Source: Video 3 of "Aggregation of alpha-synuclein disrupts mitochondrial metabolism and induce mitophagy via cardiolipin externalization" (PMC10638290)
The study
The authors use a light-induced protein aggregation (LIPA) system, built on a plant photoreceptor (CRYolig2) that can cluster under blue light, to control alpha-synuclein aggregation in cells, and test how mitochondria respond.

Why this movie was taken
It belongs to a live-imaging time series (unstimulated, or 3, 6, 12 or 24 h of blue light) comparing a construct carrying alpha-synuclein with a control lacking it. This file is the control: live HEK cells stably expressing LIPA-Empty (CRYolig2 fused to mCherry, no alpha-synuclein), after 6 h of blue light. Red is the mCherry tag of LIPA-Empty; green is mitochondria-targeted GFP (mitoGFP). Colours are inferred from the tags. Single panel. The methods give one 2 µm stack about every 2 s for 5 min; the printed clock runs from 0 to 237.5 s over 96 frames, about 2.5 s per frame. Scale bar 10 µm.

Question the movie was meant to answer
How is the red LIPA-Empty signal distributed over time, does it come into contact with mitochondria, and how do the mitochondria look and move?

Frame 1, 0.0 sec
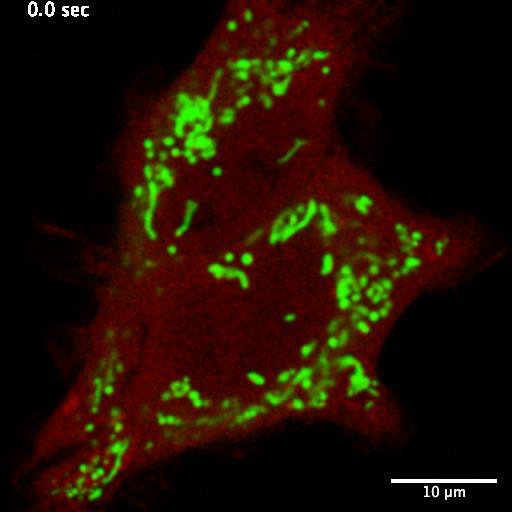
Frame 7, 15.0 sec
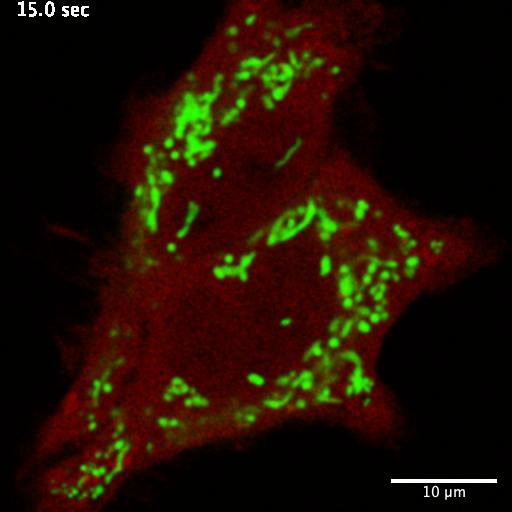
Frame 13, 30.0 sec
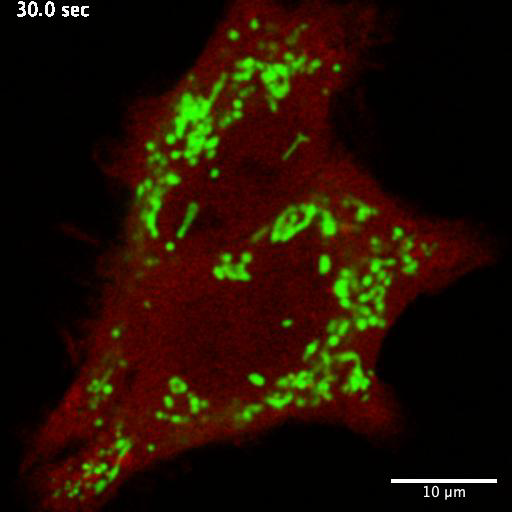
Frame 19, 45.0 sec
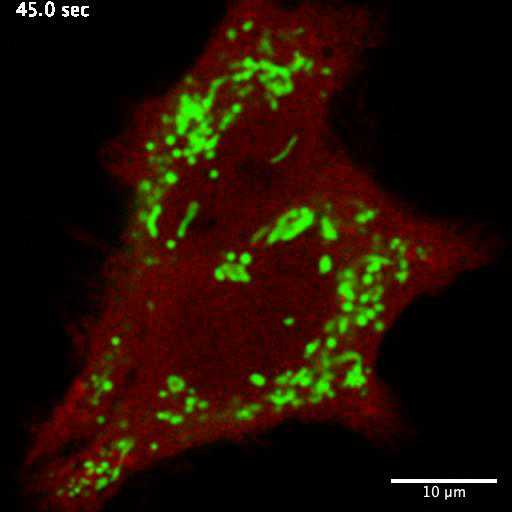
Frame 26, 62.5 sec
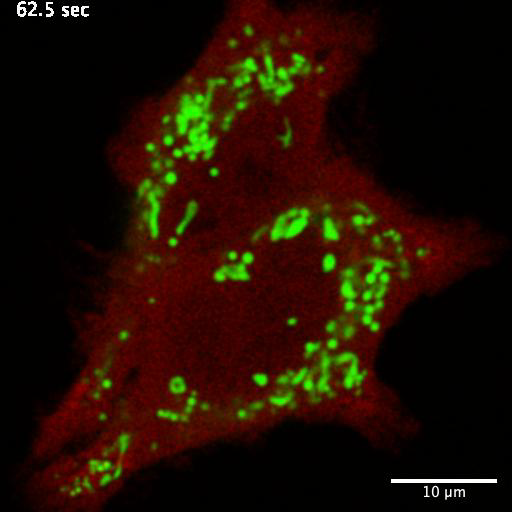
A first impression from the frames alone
Isolated mitochondria round into spheres without dividing and stay round. Seen: both start as short rods, shorten while widening, are nearly round by about 105 s and stay round to 237.5 s, while most nearby shape changes reverse. Using the sizes in the notes (2.0 x 0.9 to 1.3 x 1.3 µm; 1.7 x 0.85 to 1.1 x 1.1 µm) and treating them as capped cylinders becoming spheres, volume is roughly conserved (about 1.1 to 1.15 and 0.8 to 0.7 µm³). Inference: this suits loss of a stretching force or rounding by membrane tension better than large osmotic swelling, although blur limits the estimate. Cause (imaging light, prior blue light, detachment from cytoskeleton) is unknown.

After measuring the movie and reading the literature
Short mitochondria round up without dividing during imaging
In one control cell, three of ten tracked rod-like mitochondria in the movie slowly became round over about two minutes without visibly dividing and stayed round; the cause was not tested, and this kind of rounding is already known in stressed mitochondria.

The tests that would name a cause could not be run: there is no 3D volume, membrane-potential or microtubule signal, no laser-dose series and no unimaged control. What follows is a shape observation in one cell.

Two isolated short mitochondria in the lower cell become nearly circular in about two minutes and stay so. Rod A goes from 1.97 x 0.92 to 1.35 x 1.25 µm, oval B from 1.60 x 0.82 to 1.09 x 1.05 µm. After frame 48 neither exceeds an aspect ratio of 1.14, against noise of 0.04, and no split or fragment is seen. The trend holds at three thresholds. A smaller unsaturated object, C, also rounds, mainly by shortening and near the resolution limit. In all, 3 of 10 rods tracked for at least 70 s became round, 5 stayed elongated and 2 ended between; 1 of 11 round objects became a rod. The first reader's statement that most nearby changes reverse was not tested.

Widening of A and B argues against rods tipping on end. Volume is undecided: A's modelled volume rises 20-30% and B's falls about 10%, with saturated cores, and mean green falls about 20% during the movie. Similar decay times of about 50-70 s in three objects hint at a shared condition in that cell, but ordinary release of tethers fits nearly as well.

Five other movies give one partial repeat. In an unstimulated LIPA-α-syn cell 1 of 6 rods rounds, but with loss of area and only 8% widening, so it may be leaving focus. Videos 1, 2 and 4 offered two usable rods and no clear case; Video 8 was not in the final count. All movies carry imaging light, and the networks in Videos 1 and 2 stay largely tubular, so light alone is not a sufficient explanation.

The source paper scores whole networks, finds no significant shape change in LIPA-Empty and uses this movie for contact counts. Its Mitotracker signal is unchanged in LIPA-Empty at 6 h, which speaks against general depolarization. The nearest known work shows uncoupled mitochondria shortening into spheroids without fission, with collapse of shape support as the proposed reason; photo-oxidation shortens and widens mitochondria over a similar time. What remains new is only the setting and a decay time from three objects. The finding is a modest caution: some round mitochondria in such a control may have become round during filming.

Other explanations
1. Ordinary release of stretch (motor or tether detachment) in an unstressed cell: about 30%. For: selective, isolated objects, partial repeat in an unstimulated cell. Against: three objects in one cell in one time window. No cytoskeleton image, so barely distinguishable from the leading reading.
2. Osmotic swelling: about 15%. For: A's modelled volume +20-30%, and its area at threshold 220 +40%. Against: B falls about 10%, C's area falls, and the static dot does not grow.
3. Tipping end-on: about 5-10% for A or B, more for C and the Video 6 rod. Against for A and B: width rises 27-42%, whereas a tipped rod keeps its width. For C and Video 6: width rises only about 8-9% and area falls.
4. Division out of plane: about 5%. No step or fragment in frames 1-48; B loses area gradually.
5. Saturation, threshold or focus artefact: under 5% for A and B. Same trend at thresholds 127, 180, 220. Frame-wide green loss of 20% means some focus loss or bleaching did occur.
6. LIPA-Empty aggregate contact: under 5%. No resolved aggregate at A or B, but red compression makes the test weak.

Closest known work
Nearest: PMC5762872 (opened). After the uncoupler CCCP, tubular mitochondria shorten along their long axis to globules without fission or fusion; initially short ones quickly become spheroidal, with a plateau in minutes, explained as collapse of shape support rather than swelling. Same: shape path, no division, time scale of minutes. Differs: no uncoupler here, 3 of 10 rods rather than most, no EM, solid rather than ring-like at this resolution.
PMC10691360 (opened): Chlorin-e6 plus light in HeLa; about 60% of mitochondria lose at least 20% of length by 120 s, with widening and swelling, unevenly. Differs: added photosensitizer; its control cells did not change after 60 s.
PMC11853634 (opened): imaging laser gives pearl-necklace mitochondria in fibroblasts, only with red mitochondrial dyes. Differs: dye, cell type, beads.
PMC4802380 (abstract only): shortening with re-elongation during redox signals in axons; reversible.
PMC6798875 (abstract only): Miro1-mediated calcium-induced shape transition; not tested here.
Left as new: only the setting (no added uncoupler or sensitizer) and a decay time from 3 objects in one cell.

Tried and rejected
Upper-cell seeds first had wrong coordinates, redone in a check. Mid-cell dots merged with a cluster and were dropped. Threshold 80 for A merges with its neighbour. An earlier census counted burned-in labels in Videos 6 and 8 as objects, and one other main-movie track ending round (x 108, y 373) halved its area, so it is not counted as rounding. One census run returned nothing; the final one masks the label bands and leaves out Video 8. Constant volume was tested and left undecided. A cell-wide rounding claim was rejected because 5 of 10 rods stayed elongated. The claim that earlier blue light is not needed was weakened, because the Video 6 repeat is a different construct with little widening.

